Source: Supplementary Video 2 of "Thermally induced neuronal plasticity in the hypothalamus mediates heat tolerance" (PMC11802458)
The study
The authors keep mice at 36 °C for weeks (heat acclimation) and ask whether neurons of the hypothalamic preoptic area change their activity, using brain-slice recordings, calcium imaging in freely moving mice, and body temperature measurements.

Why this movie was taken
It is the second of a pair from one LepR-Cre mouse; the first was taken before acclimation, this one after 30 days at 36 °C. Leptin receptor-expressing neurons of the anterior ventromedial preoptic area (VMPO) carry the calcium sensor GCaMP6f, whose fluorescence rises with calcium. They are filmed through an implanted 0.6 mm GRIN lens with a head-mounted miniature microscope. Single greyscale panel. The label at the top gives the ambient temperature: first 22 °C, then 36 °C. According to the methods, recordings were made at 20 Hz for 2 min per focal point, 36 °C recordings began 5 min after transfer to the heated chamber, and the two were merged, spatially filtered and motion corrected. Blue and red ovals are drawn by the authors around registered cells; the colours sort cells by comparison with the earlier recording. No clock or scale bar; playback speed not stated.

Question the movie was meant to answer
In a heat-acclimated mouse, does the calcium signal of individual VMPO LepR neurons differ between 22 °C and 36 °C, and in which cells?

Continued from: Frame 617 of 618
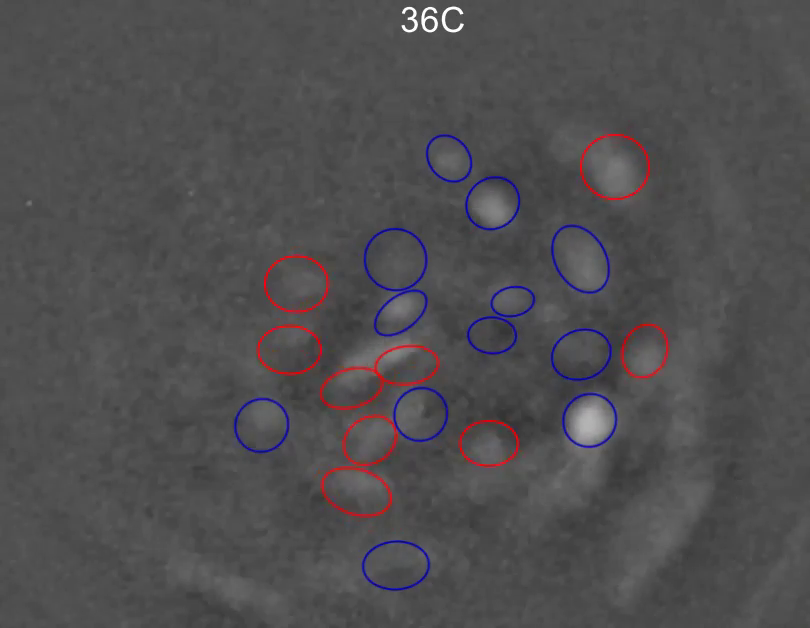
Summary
VMPO LepR neurons are thought to combine skin warmth signals with local brain temperature; in other work, warm ambient temperature stimulates preoptic LepR neurons (PMC5953538) and activating them lowers energy expenditure (PMC12393463). GCaMP6f reports their spiking indirectly, and each cell is shown relative to its average across the merged recording, so dark at 22 °C partly mirrors bright at 36 °C. At 22 °C (frames 1–307), no neuron shows a sustained, convincing calcium rise. The lower cell of the upper pair begins very dark and partly recovers, probably as filming settles, and the round right-flank cell (earlier also called the lower-flank cell) stays dark. At 36 °C (from 309) many cells gain calcium together by 319. Further shared episodes follow around 375, 413 and 521–535, each led by the round cell, which falls to background by 481 and brightens again by 617. Timing differs between cells: the elongated neuron peaks early, and the outermost left neuron outlasts the round cell near 431. The upper pair, uppermost right and outer-flank neurons stay more persistently raised. If each half lasts 2 min, these phases span seconds to tens of seconds, consistent with fluctuating shared drive filtered by cell-specific input or excitability.

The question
Largely yes for this session. Thirteen of the 21 outlined cells stay above their 22 °C level after the first 10 s or so of the 36 °C recording. The difference is largest in the round right-flank cell, then the lower cell of the upper pair, the right-hand member of the touching pair and the elongated neuron; the upper cell of the upper pair, large oval, outer-flank, uppermost right and outermost left cells follow. The upper small central cell gains modestly, while the lower small central cell and the lower-edge neuron show no convincing heat response; both dip at the join here and in the earlier movie, a start-of-filming effect. Responders occur in both author classes. Before acclimation, most of the twelve cells outlined in the first movie brightened only in brief shared episodes and fell back to their 22 °C level; the round cell barely responded. Image noise is similar in both movies, so display scaling alone does not explain this. Bands outside the cells also change from dark to bright here, so focus or background shifts may inflate the step. Frame 481 helps: the round cell is at background while the bands remain bright. One mouse and one session each cannot prove an acclimation effect.

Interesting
1. The round right-flank cell is active in repeated episodes under constant heat (375, 415, 535, 617). Contrast in the tissue outside all outlines rises and falls with it (correlation about 0.8), so labelled processes, shared input or focus change may take part. This could reflect fluctuating input, behaviour or intrinsic bursting. I am fairly confident of the episodes, not of their cause. Simultaneous brain temperature and behaviour recording, plus slice recordings with synaptic blockers, would test it.

2. Persistent, intermittent and unresponsive cells are intermingled (481, 617), suggesting LepR neurons are functionally mixed. After acclimation the heat signal is sustained, where before it was mostly brief. Persistent firing could come from raised intrinsic excitability or lasting input. Confidence is moderate, because one short session cannot establish stable types. Repeated heating of the same registered cells, then transcript mapping and slice recording, would show whether the types are fixed.

3. Many cells brighten together (319, 413, 521), then separate. A shared input could recruit them briefly, perhaps from parabrachial glutamatergic neurons, which project to the VMPO (PMC7935488), with local inhibition or adaptation ending activity cell by cell. Confidence is low, since diffuse brightness also changes. Neuropil subtraction and a calcium-insensitive fluorophore would check for artefact; silencing parabrachial terminals during imaging would test the input.

